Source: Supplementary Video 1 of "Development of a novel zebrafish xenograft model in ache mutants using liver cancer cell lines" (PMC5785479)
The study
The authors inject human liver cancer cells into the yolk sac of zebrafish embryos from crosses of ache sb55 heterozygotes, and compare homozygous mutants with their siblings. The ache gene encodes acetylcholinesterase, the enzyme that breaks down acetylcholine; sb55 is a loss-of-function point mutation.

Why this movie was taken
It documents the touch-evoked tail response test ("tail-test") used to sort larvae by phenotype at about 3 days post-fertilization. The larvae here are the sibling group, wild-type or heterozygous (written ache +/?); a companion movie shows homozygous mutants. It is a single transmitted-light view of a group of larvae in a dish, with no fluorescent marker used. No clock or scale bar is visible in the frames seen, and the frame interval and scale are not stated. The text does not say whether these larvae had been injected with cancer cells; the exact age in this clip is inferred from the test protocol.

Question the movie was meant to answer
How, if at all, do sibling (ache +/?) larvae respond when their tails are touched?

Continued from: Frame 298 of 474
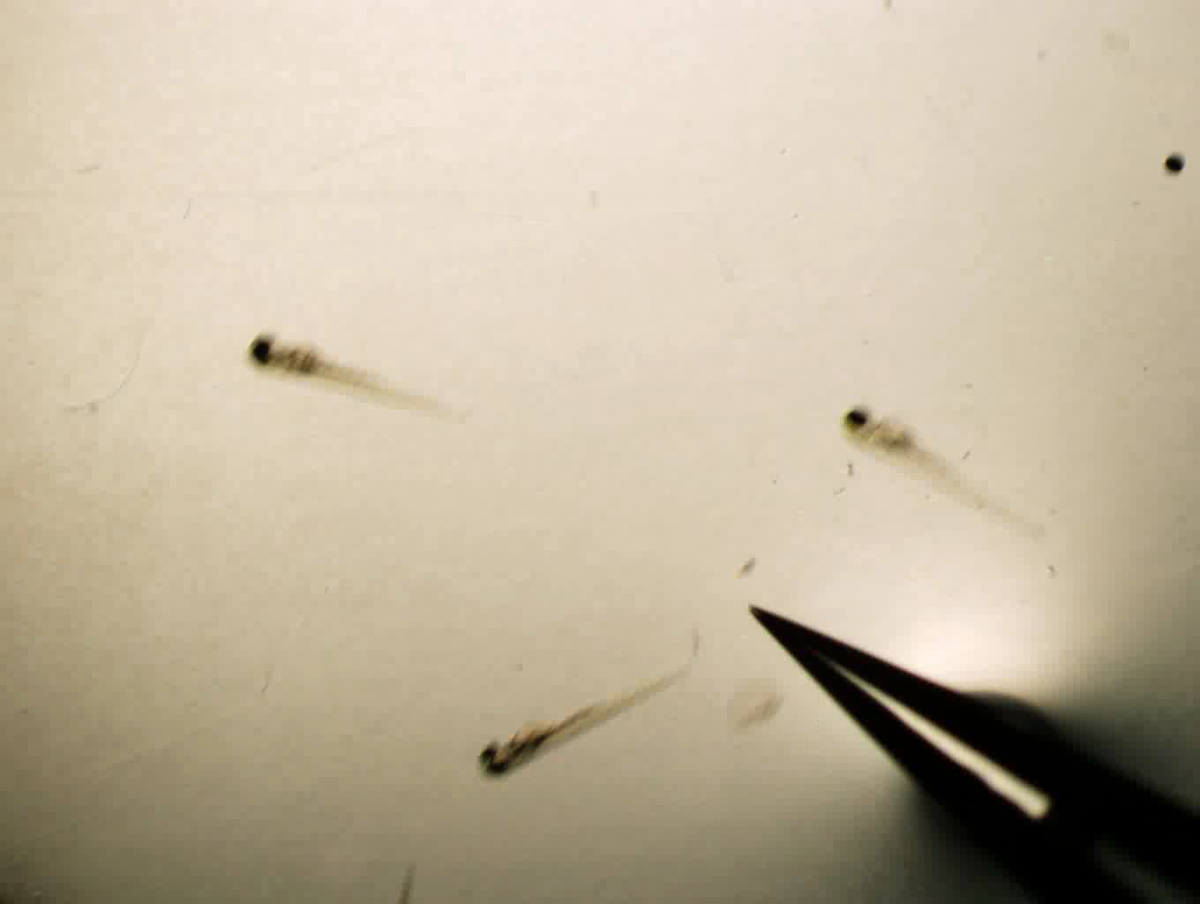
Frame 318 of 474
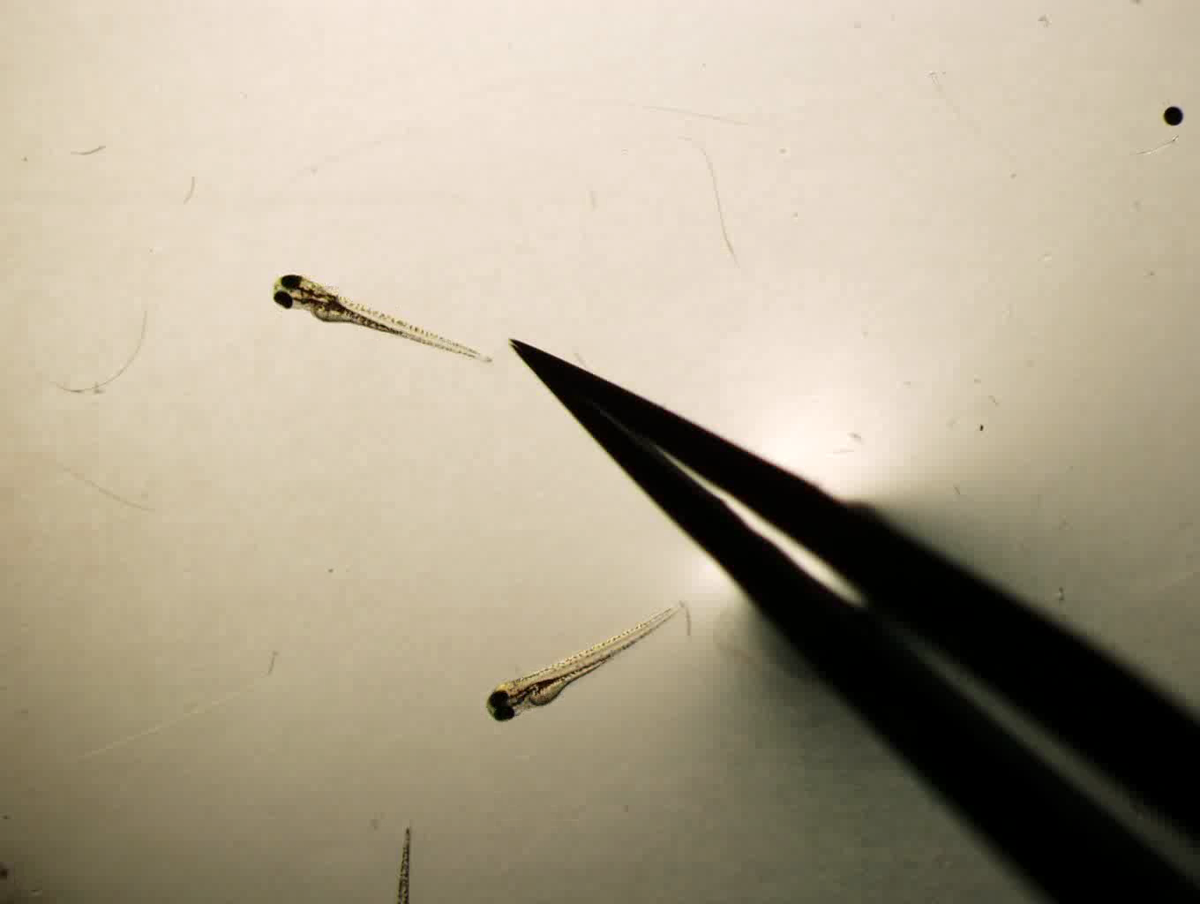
Another sibling's escape circuit has fired, and only after the forceps reached its tail. The larva stays straight as the tool travels around it, rolling slightly so that its eyes overlap. Its tail then swings the way the tip is moving while its head barely shifts, so the body pivots. The forceps probably pushed the skin directly, exciting Rohon-Beard neurons, though the blurred tail could also include the start of an active bend. It is next caught as a sharply bent, faint blur more than a body length away, and one frame later it is leaving the view, while debris nearby holds its place. Trunk muscle must have carried it off, and the deep bend followed by rapid travel fits repeated contractions with acetylcholine cleared between them.

The other two larvae keep straight axes throughout, even as their sibling bolts past and the tip passes close to one tail, which again suggests that skin contact is needed. The tip now sits just short of the other larva's tail, so neither can be scored yet. The fourth larva, visible only by its tail at the view's edge, also stays still.

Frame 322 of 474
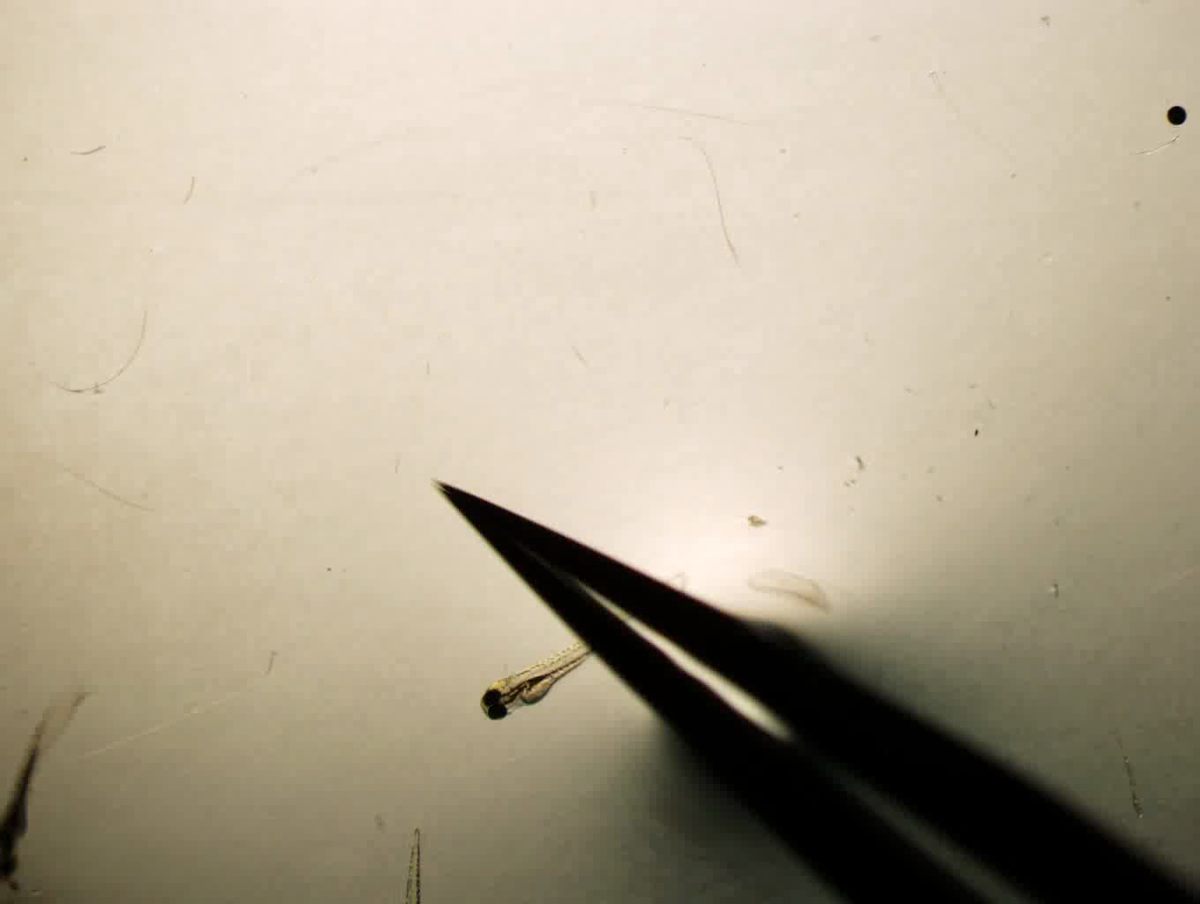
Another sibling's escape circuit has fired as the forceps reached its tail. The larva stays straight until the tip lies beside and partly over the tail end. One frame later its body is only a faint, forked S-shaped blur ahead of its resting place. By the next, what is almost certainly the same larva is leaving the view, its head turned well away from its original heading and its tail still blurred. The fork probably records several postures within one exposure, fitting fast left-right contractions that need acetylcholine cleared between them. Rohon-Beard neurons in the tail are again the likely input, though contact is unresolved.

The second larva's tail curves toward the approaching shaft and is then hidden beneath it, while its head barely moves. This could be a push, water drag or the start of a muscle bend, so its trial is open. The fourth larva's tail stays nearly still despite its neighbour's escape.

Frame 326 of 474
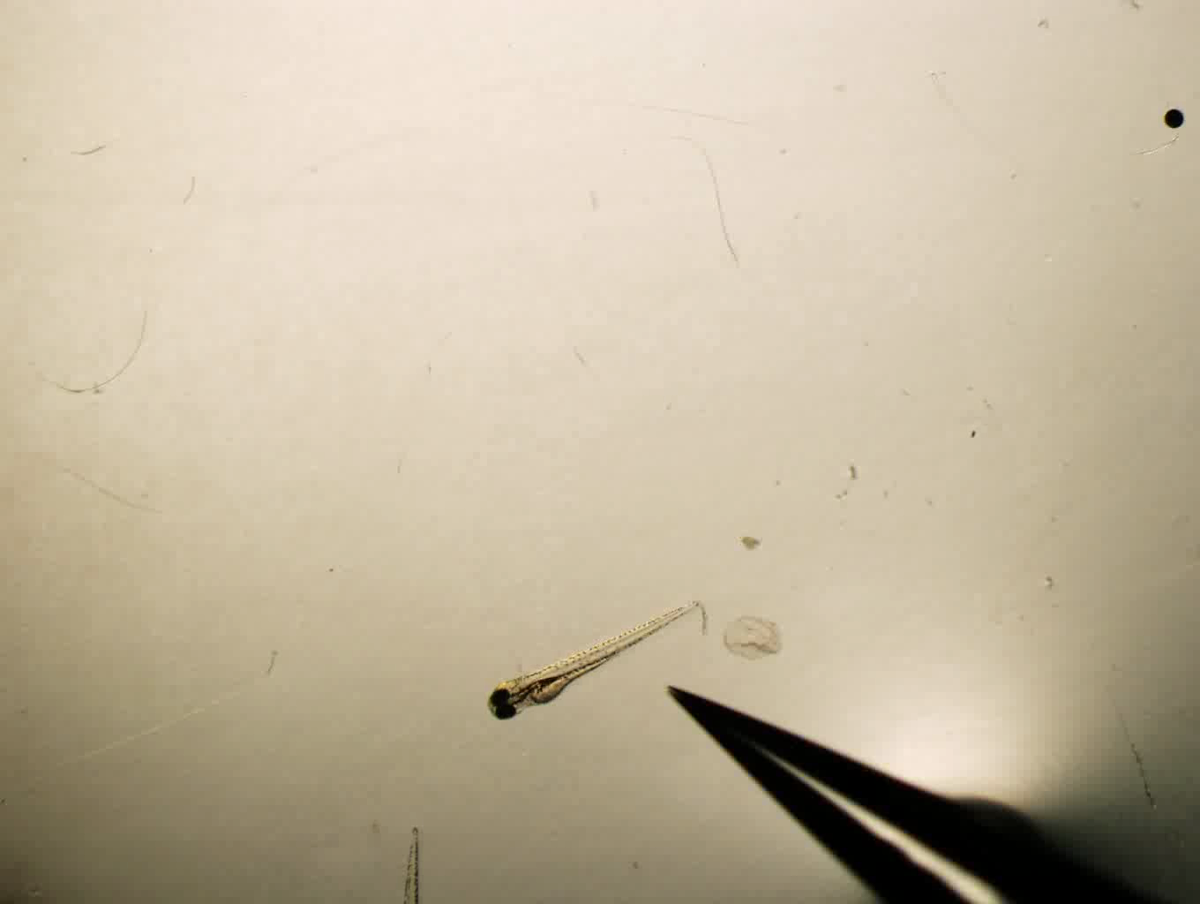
The second larva's escape circuit has not visibly fired, even though the forceps sweep back across its tail and withdraw. Its trunk comes out from beneath the tool straight and in almost the same place, with none of the deep bends or forward thrust of its siblings. Its tail swings slightly the way the tool retreats, while a membranous piece of debris beside it drifts the same way and tumbles. Water drag therefore probably moved the tail, which also makes a muscle bend an unlikely cause of the earlier curve. The small hook that seems to end its tail is a separate strand of debris lying against it, so it is no sign of a bend.

The forceps probably passed above the skin without exciting Rohon-Beard neurons, although a touch below threshold remains possible. This larva cannot be scored as a non-responder. The escaping sibling completes its exit, and the fourth larva's tail stays still.

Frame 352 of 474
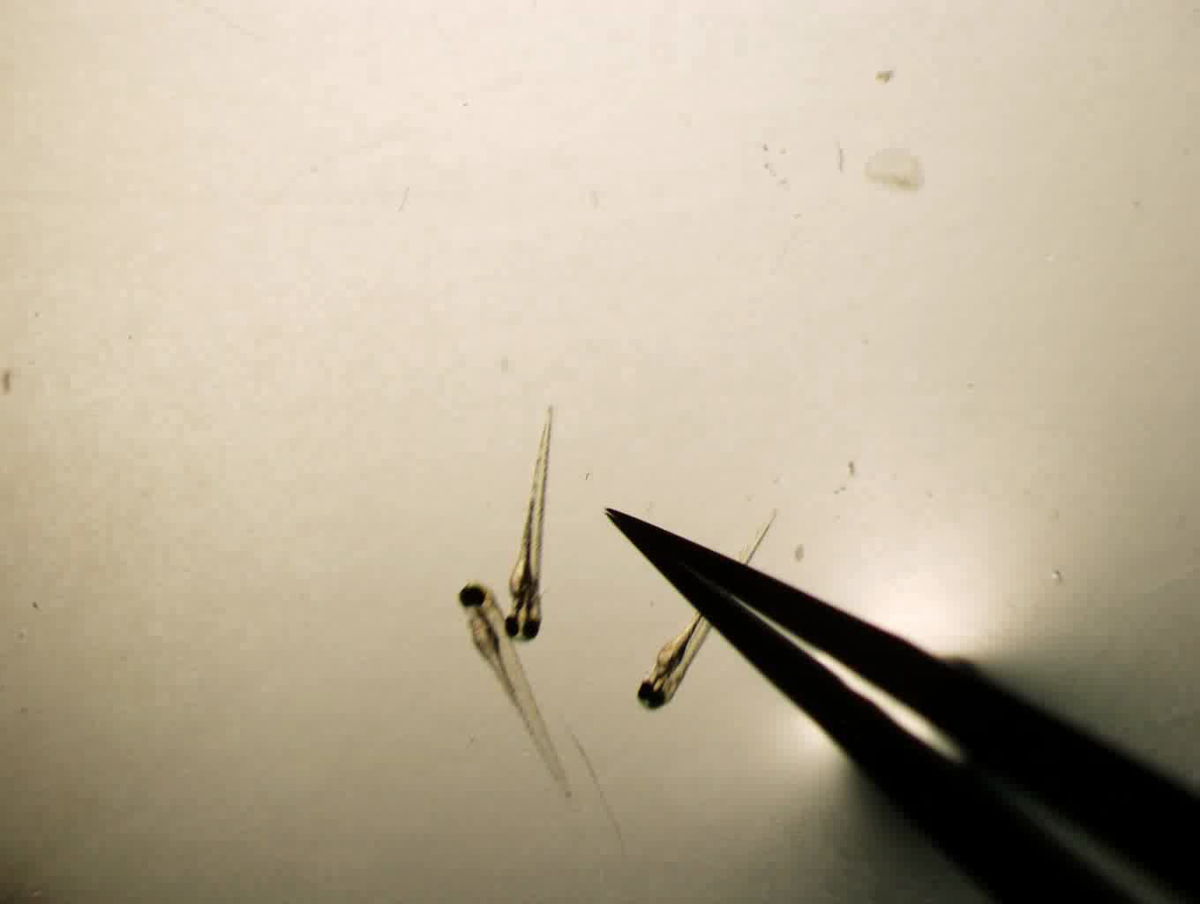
The second larva has now escaped too, so its earlier stillness was not a failed response. It is straight and at rest as the tip comes up beside its tail. One frame later the tip has swept across where its tail lay, and the larva is a faint S-shaped blur turned well off its resting axis. By the next frame it is gone. The membranous debris and a small strand where its tail ended stay behind, so its own trunk muscle carried it off. Rohon-Beard neurons in the tail probably started this, although the contact is not resolved. Opposite curves along one body fit left and right muscle contracting in turn, with acetylcholine cleared between pulses, although the exposure may merge several postures.

The fourth larva ignores this departure, then is brought in by the moving dish with two others. All three keep straight axes and travel roughly with the debris, so their muscle is probably relaxed. The forceps' shaft crosses one trunk without a bend, probably above the skin. All three remain unscored, and some could be earlier escapees.

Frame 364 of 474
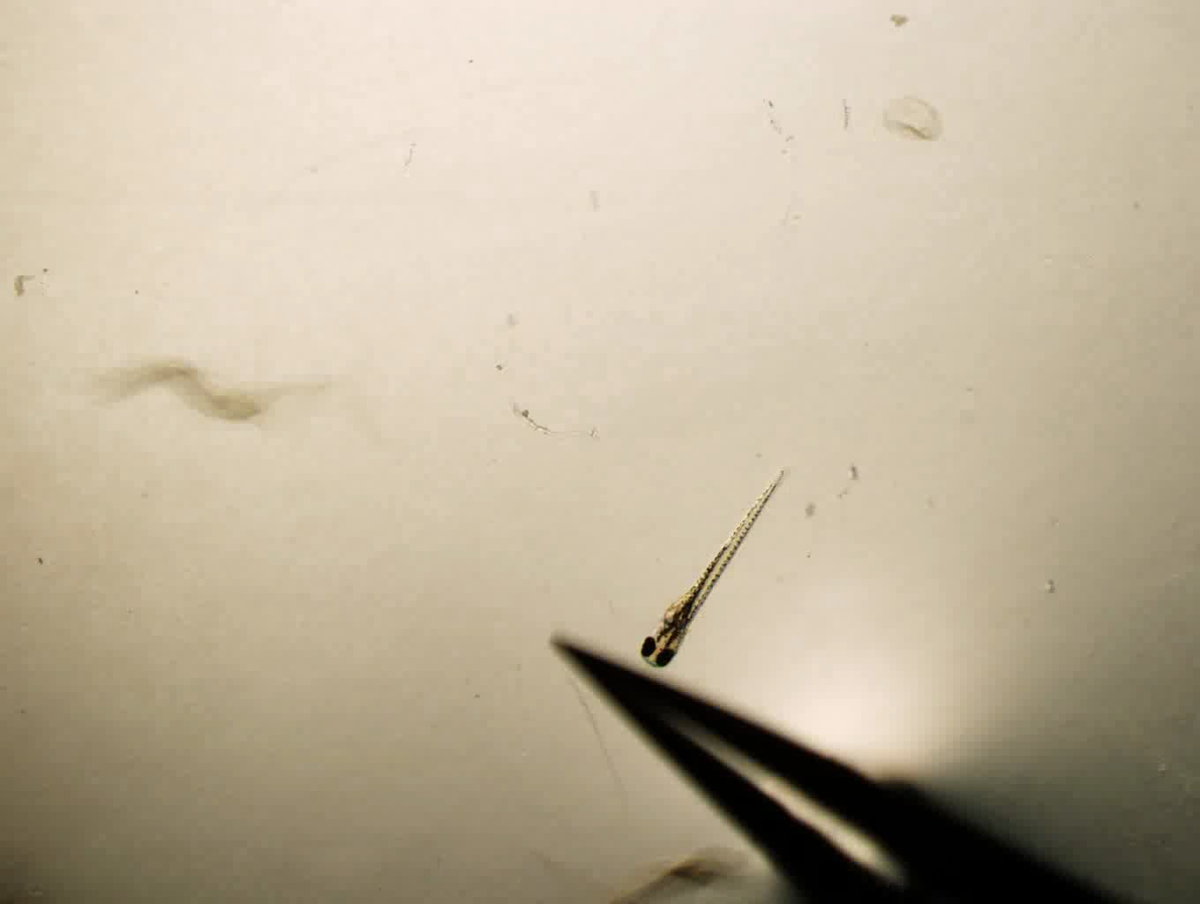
Two of the three siblings now escape in turn, each as the forceps reach its own tail. The first fades from its resting place when the tip crosses its tail, as if leaving during that exposure, and is then gone. Its neighbour, lying almost alongside, keeps a straight axis, so neither its partner's start nor the stirred water is enough. Once the tip reaches the neighbour's tail, it too leaves, and a wavy, blurred body, almost certainly this larva, appears well ahead of where its head pointed. Opposite bends along one body fit left and right muscle contracting at different levels, with acetylcholine cleared between pulses, although the exposure may merge several postures.

The third larva stays put as the shaft sweeps over it, probably above its skin. It rolls from its side to show both eyes and its back, either passively or by an active righting movement, and remains unscored. Two more larvae edge into view beyond the forceps, unbent, shortly before the neighbour leaves. As it does so, neither is where it lay, and one blurred body is probably swimming. The tip has not visibly come near them, so their trigger is unknown.

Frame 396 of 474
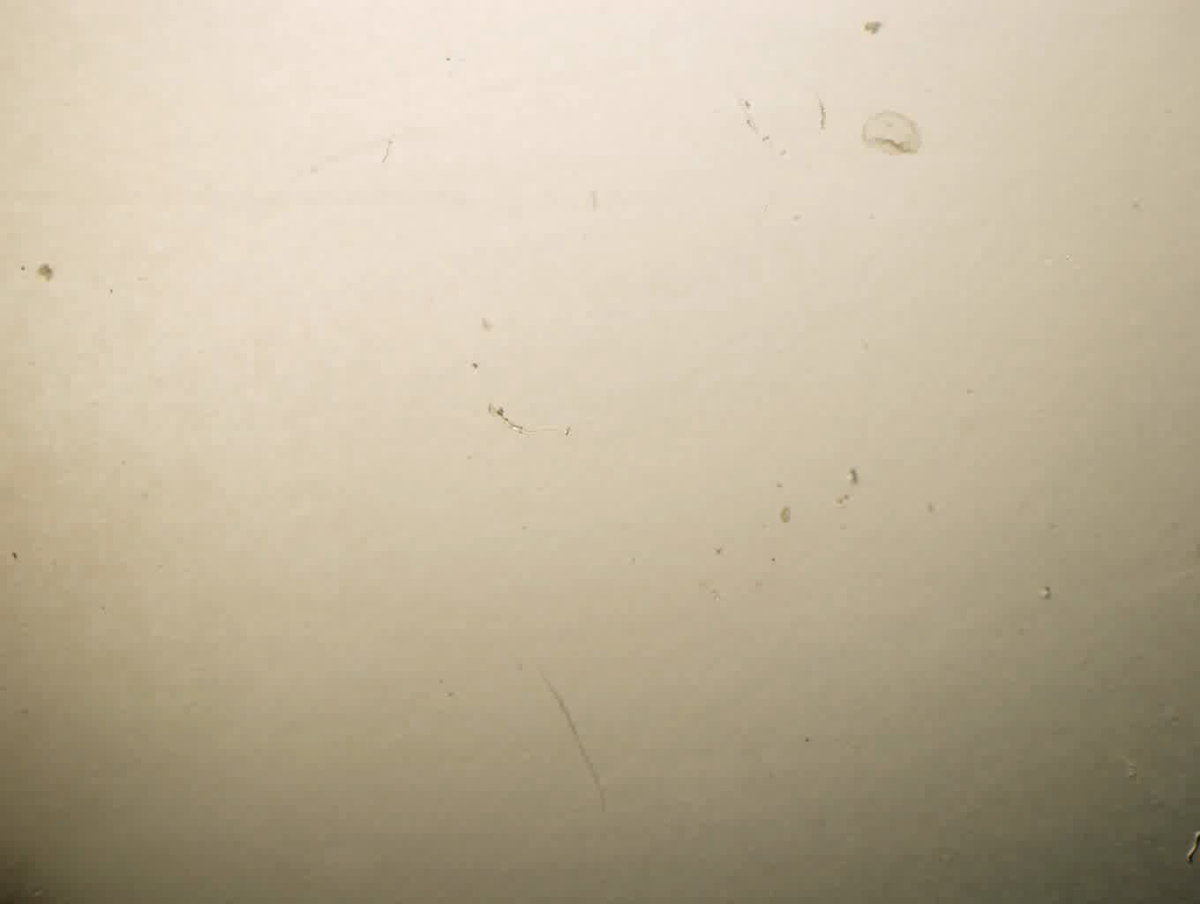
The third larva has now escaped as well, so its stillness under the sweeping shaft was not a lack of response. It lies straight with both eyes showing as the tip comes in beside its trunk just behind the yolk. Its head has swung slightly while its tail stays nearly in place, which could be passive drag from the retreating forceps. In the next frame the tip lies across where its trunk had been, and the larva is a wavy blur heading out of view in roughly the direction its head pointed; a frame later it is gone. A strand of debris near its path holds its place, so its own muscle carried it away. Rohon-Beard endings in the trunk skin are the likely input, although contact is not resolved. Opposite curves along the body fit left and right muscle contracting in turn, with acetylcholine cleared between pulses.

The two blurred swimmers have also left the view, one of them still blurred as it passes beyond the forceps, and none returns before or after the tool withdraws. With only debris remaining, no response is being tested now.

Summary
In these sibling larvae, skin touch neurons probably excite spinal and hindbrain circuits. Motor neurons then release acetylcholine onto trunk muscle, and acetylcholinesterase clears it so the two sides can contract in turn. Acetylcholine itself is not visible here.

At frame 1 about a dozen larvae rest with straight trunks. By frame 51 the forceps have set half of them swimming, and by frame 74 most of the others have left one by one. The last of this group is gone by frame 129. Further larvae, brought in as the dish moves, escape between frames 101 and 161, one of them twice, then by 211, and by 231, when one reaches the wall, slows sharply and slides on alongside it. One larva swims through untouched at 250–253. Between frames 310 and 370 six more escapes follow in turn as the forceps reach each larva, and by 396 only debris remains. Between trials, resting larvae mostly move with the dish, their axes straight.

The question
Sibling larvae respond to tail touch by swimming off rapidly, usually headfirst and out of view. The movie answers this clearly for behaviour. The best evidence is frames 225–231 and 310–313, where the forceps push a tail aside and the larva darts away, and frames 320–322, 328–329, 362–364 and 369–370, where a wavy blurred body appears within one or two frames of the tip reaching a resting larva. No clearly touched larva failed to respond, but one left view untested around frame 248. Contact is rarely resolved, and at least one larva was tested twice. No latency can be measured, because the time scale is not given and the picture stalls in places, notably frames 113–148. The movie alone cannot show that acetylcholinesterase is required. In the mutant companion, larvae bend and shift when the forceps pass, but about a dozen are still grouped in view at the end, so what they lack is sustained swimming rather than all movement.

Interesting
First, after the initial mass escape, resting larvae often ignored fleeing neighbours and nearby forceps (frames 74, 112, 145, 322, 356). Touch may be a far stronger trigger than water flow. I am moderately sure, since a few swimmers had no visible touch (frames 250–253, 364); calibrated water jets against fine-filament touch, with and without lateral-line ablation, would test this.

Second, one larva escaped, came to rest straight within a few body lengths, and escaped again (frames 107–161). The neuromuscular junction seems to recover fully between bouts. One animal makes this tentative; repeated touches to single larvae of each genotype, with muscle recordings, would show whether mutants tire or stay contracted.

Third, one larva slowed sharply at the wall, turned and moved on along it (frames 231–233). Head contact may renew or redirect swimming, or the larva may only have been gliding. High-speed video with and without a wall, plus motor nerve recordings, could separate these.

